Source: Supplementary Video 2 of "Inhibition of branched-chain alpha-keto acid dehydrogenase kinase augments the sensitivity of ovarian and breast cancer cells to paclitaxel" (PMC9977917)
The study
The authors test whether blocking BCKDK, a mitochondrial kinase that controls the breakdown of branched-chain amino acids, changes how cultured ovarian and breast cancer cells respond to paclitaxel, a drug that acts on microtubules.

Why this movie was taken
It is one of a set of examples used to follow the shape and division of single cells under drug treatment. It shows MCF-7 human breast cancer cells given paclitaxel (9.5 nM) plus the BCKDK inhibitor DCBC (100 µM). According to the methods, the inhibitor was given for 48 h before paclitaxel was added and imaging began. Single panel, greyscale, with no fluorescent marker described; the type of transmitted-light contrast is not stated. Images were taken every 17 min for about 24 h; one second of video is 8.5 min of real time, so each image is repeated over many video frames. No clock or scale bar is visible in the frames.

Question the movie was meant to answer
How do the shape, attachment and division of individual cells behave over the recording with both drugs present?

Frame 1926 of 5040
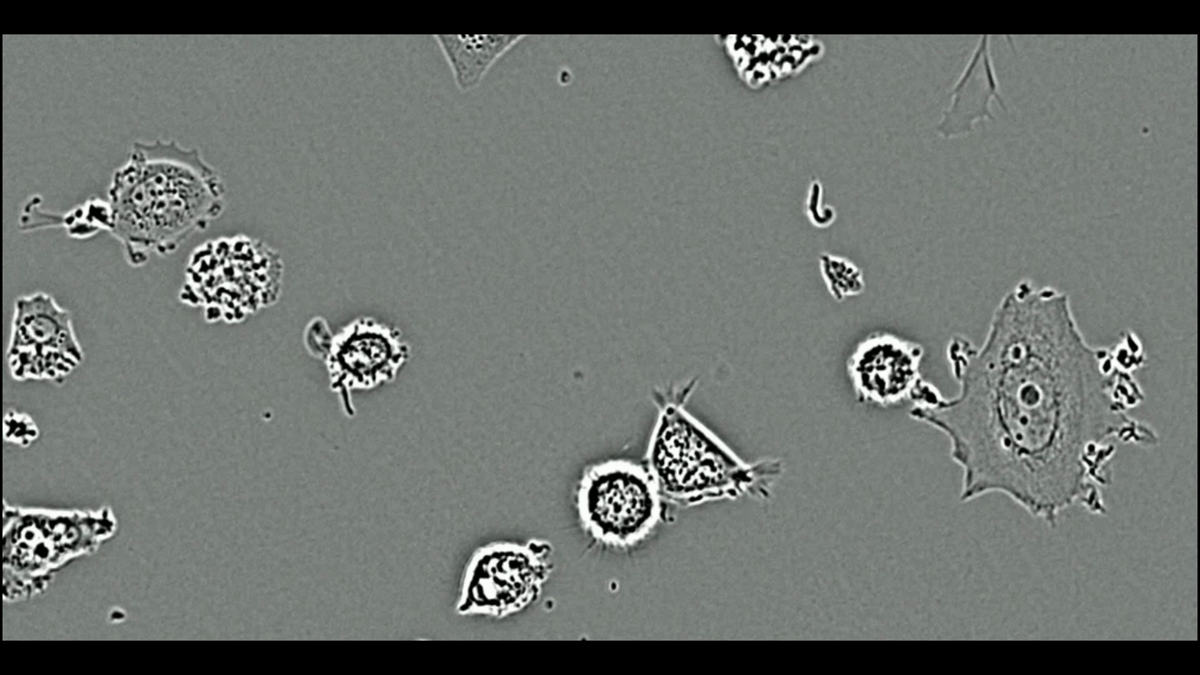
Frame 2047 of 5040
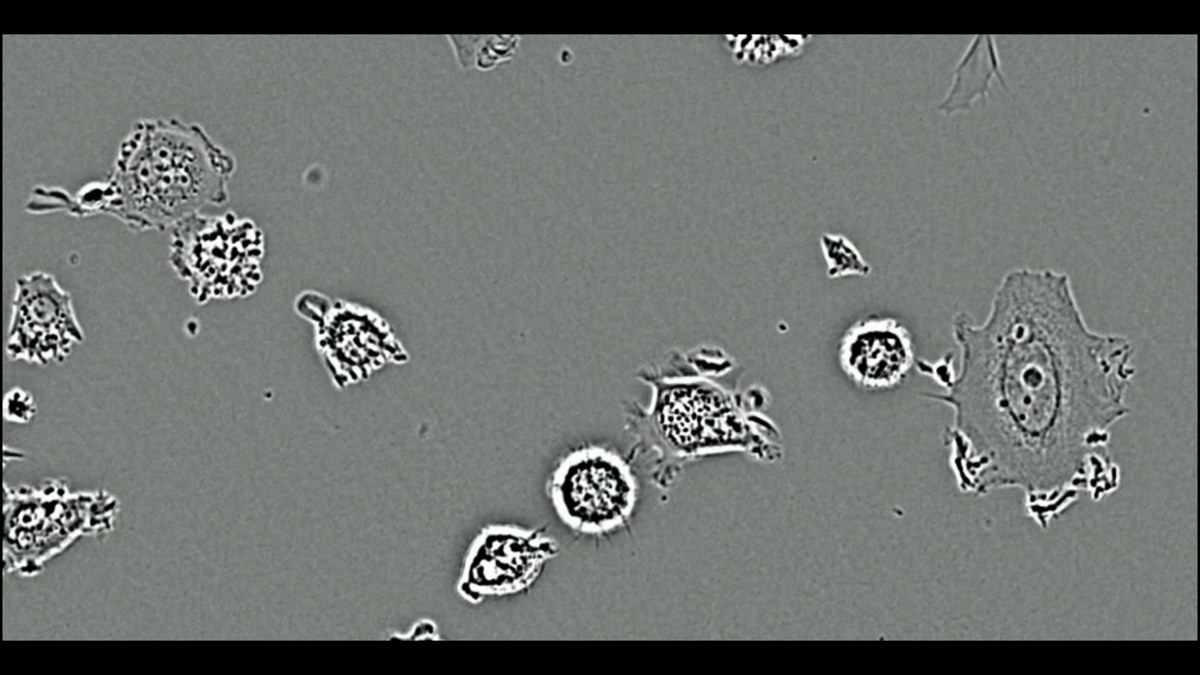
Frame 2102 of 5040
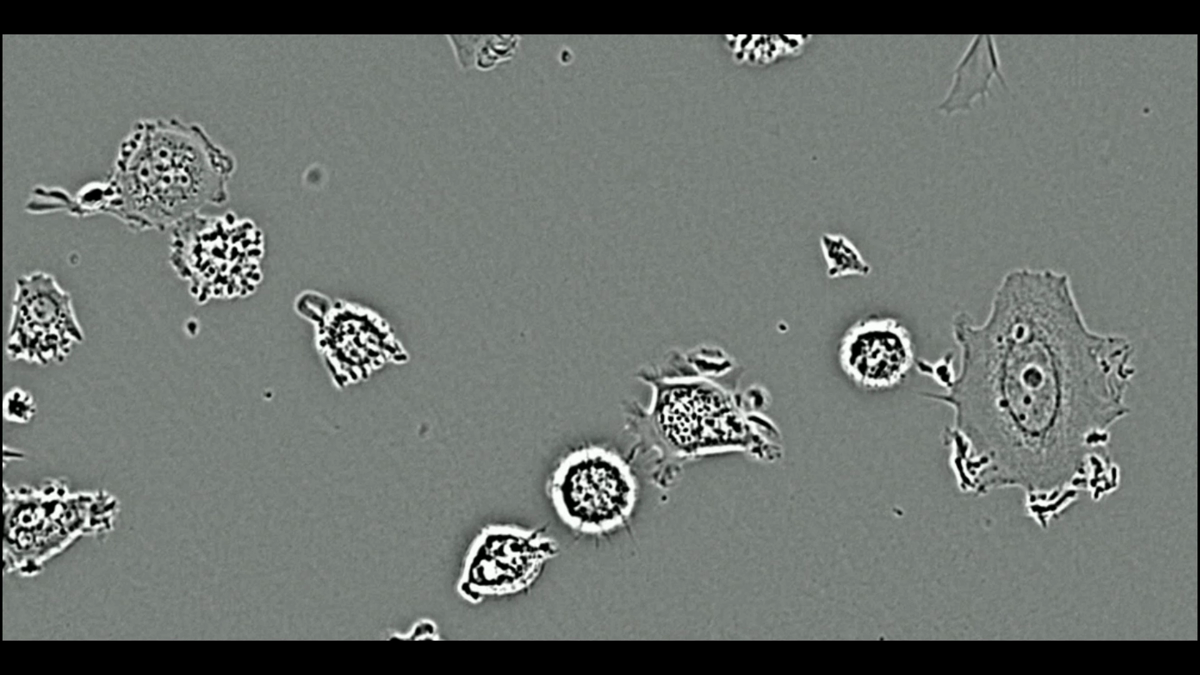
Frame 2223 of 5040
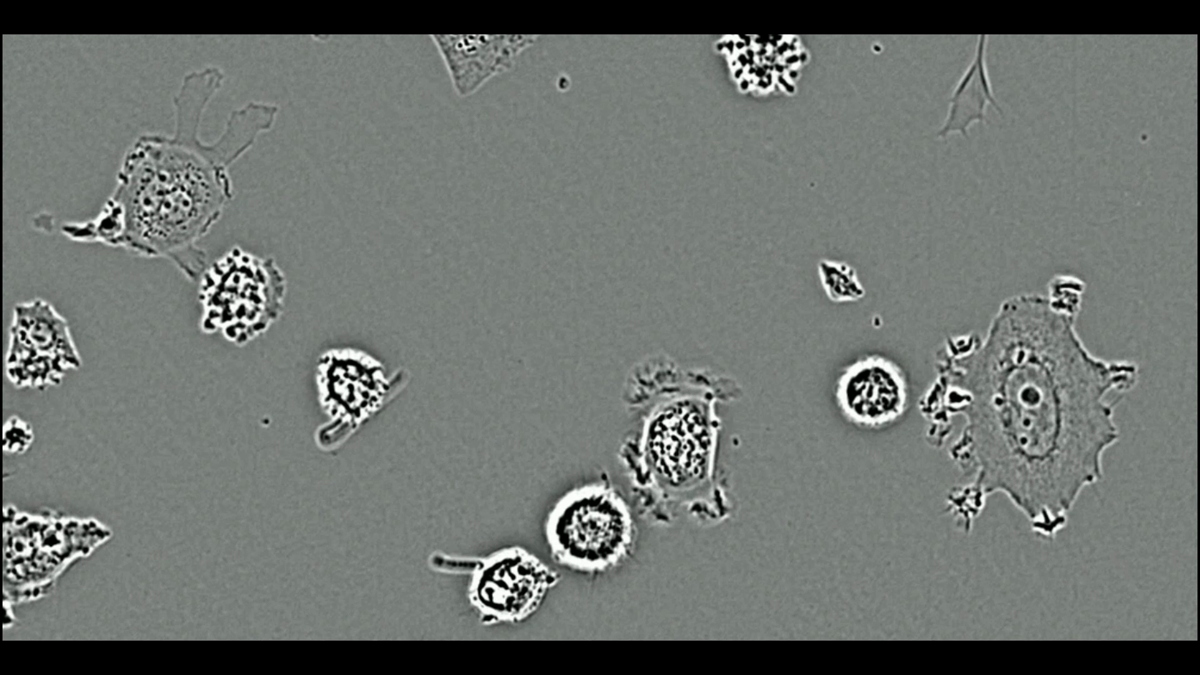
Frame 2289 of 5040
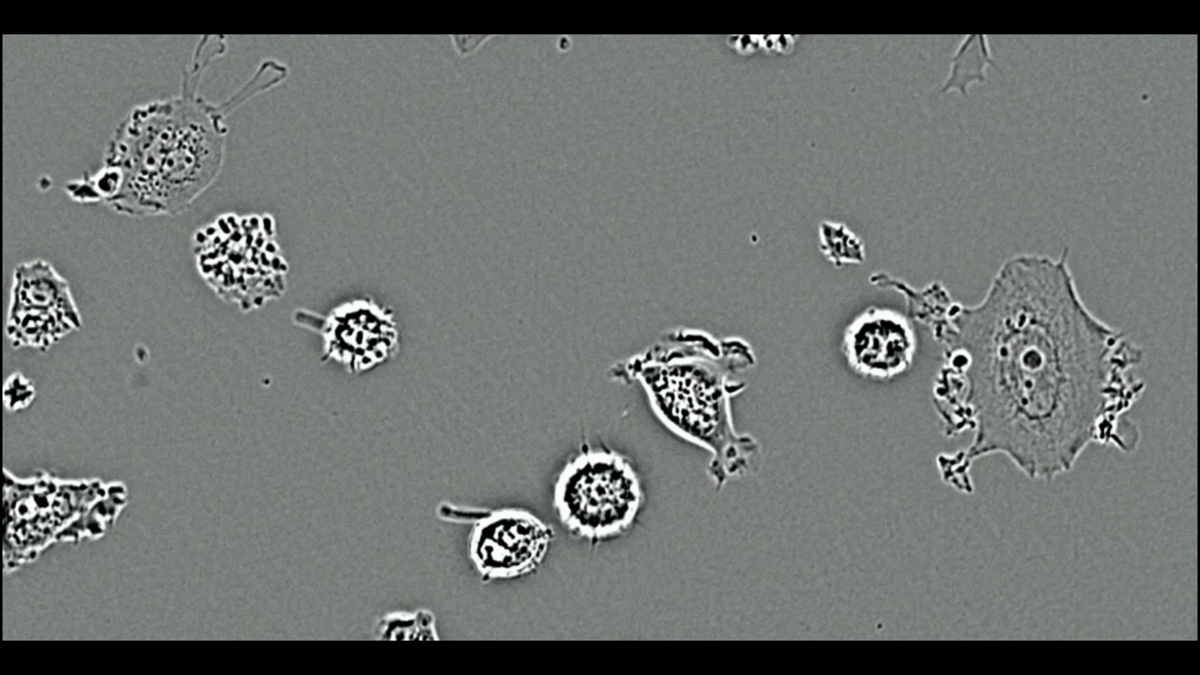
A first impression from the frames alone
Rods appear on rounded cells but not on smoothly rounded ones, so they may mark an interphase-like microtubule state. Seen: the granular cell loses its polarised shape and shows a clear rod from about 1709. The lower cell has one by 2136, and the central cell shows spikes and short rods from 2828, after its blebbing began (2531). The central cell made none during about 6.5 h as a smooth sphere, and the smooth blebbed round cell shows none in any sampled frame. The granular cell's rods become loops and hooks (3845-4984). Known from other work: detached breast cancer cells can make microtubule-based microtentacles, and paclitaxel favours them, whereas in mitosis microtubules are mostly gathered in the spindle. Inference: rod competence may need interphase-type microtubules. The central cell's rods would then support mitotic exit without division, a readout the notes did not use. Against this, the formerly elongated cell blebs without clear long rods.

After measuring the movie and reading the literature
A rod on one cell is stuck debris
The striking rod on one drug-treated breast cancer cell looks like a loose thread with two free ends that landed on it ready-made, so its presence says little about the state of that cell's microtubules.

What could not be tested comes first: the movie has no marker for tubulin, actin or cyclin B1, and the set has no drug-free control. Neither the rods' make-up nor the cells' cycle state can be known.

Two cells carry long rods, as the first reader saw, and the two smoothly rounded cells carry no thick ones. The question is whether the rods belong to the cells.

For the granular cell I think not (about 0.9). At images 24-26 it has only a knobby tail, and at 27 a short stub. At image 28 (frame about 1711, 7.9 h) a long hooked filament is complete, lying across the tail with both ends free. Hours later the 'loops and hooks' show a straight shaft, a loop crossing itself and a short end, again with two free ends. In 5 of 5 traced images both ends are free. Length is 156 px at first, when part is hidden, then 168-171 px. A protrusion has a root; here none is seen. The stub at 27, the 8% shorter first value and the untraced images between leave some doubt.

Loose rods and hooks drift through the same field, with widths close to the attached ones. They are clear in 3 of 5 other movies opened. In one, a kinked rod lands on bare plastic and stays. Another is the paclitaxel-only movie, so the inhibitor is not required. In the third, one flat cell carries branched rods for hours, then rounds with rods still projecting. Those clumps look thicker, and that cell was not shown to be mitotic; still, in this one cell, rods were present in both states.

The lower cell's rod is less certain (about 0.65 captured). It is first seen within one interval, then pivots and often lies tangentially, but its base is never seen.

The central cell was flat, a smooth sphere for about 6.5 h, then blebbed and put out short, tapered, rooted spikes, a different class of object. Fine fibres were already present on the sphere. This fits exit from mitosis without division, but also dying.

The split between two carriers and two bare cells would arise by chance one time in six. The paper mentions no rods in the passages searched and scores rounding and flattening. Metaphase-blocked MCF-7 cells are already known to lack actin-dependent protrusions, and paclitaxel to promote microtentacles. The proposed readout is unsupported: it pools an adhering filament, one rod of uncertain origin and ordinary spikes.

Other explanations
1. Microtentacles needing an interphase-like state (first reader). For: paclitaxel increases microtentacles on detached breast cells (PMC4891134); 0 of 2 smooth cells have thick rods here. Against: two free ends on the granular rod, full length within 17 min, loose rods in 3 of 5 other movies, rods on one cell both flat and rounded. About 0.05 for the granular rod, 0.25 for the lower rod.
2. Rod made and released by the same cell, still stuck to it. For: i27 stub; cells here lose pieces. Against: no long precursor at i24-26. About 0.05 for the granular rod, 0.1 for the lower rod.
3. Retraction fibres. Fit the fine fibres of the central cell (i18-40) and right cell (from i43), not the thick movable rods.
4. Blebs, filopodia or partial respreading after mitotic exit. Best account of the central cell's spikes after i42 (one cell). A dying cell would also bleb; cannot be separated without a marker.
5. Image artefact. Rejected: rods persist over many images and move independently of stage jitter.
Chance: with two carriers among four rounded cells, the claimed split arises by chance 1 time in 6 (inference), so the absence on two cells is weak evidence.

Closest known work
Nearest: PMC7847029 (opened passages): MCF-7 cells blocked in metaphase lack the large dynamic protrusions of control cells, which depend on actin. Same: cell line, and absence of protrusions in mitotic rounding. Differs: actin, not microtubules, and a clustering assay.
PMC4891134 (opened passages): MDA-MB-436; paclitaxel raises microtentacles from 21.6 to 39.6 per cell and reduces their motion. Differs: many protrusions; here one or two objects, one with two free ends.
PMC8834106 (opened passages): ovarian microtentacles average about 1.0-1.4 um; 15 min paclitaxel did not change them.
PMC5652735, PMC4467435: not opened, search openings only.
Left as new: nothing established; only an untested idea that spikes could time exit from mitosis.

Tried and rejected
An automatic search for isolated elongated objects also caught lamella edges and spindle-shaped cells, so its raw counts (25 main, 63 MOESM6, 277 MOESM3) were not used as rod counts; crops were checked by eye. Width alone does not prove identity. Rod frequency was not compared between drugs: magnification appears to differ and there is no drug-free movie. MOESM5 and MOESM9 were seen as overviews only. The lower rod's full length could not be measured because its base is hidden.

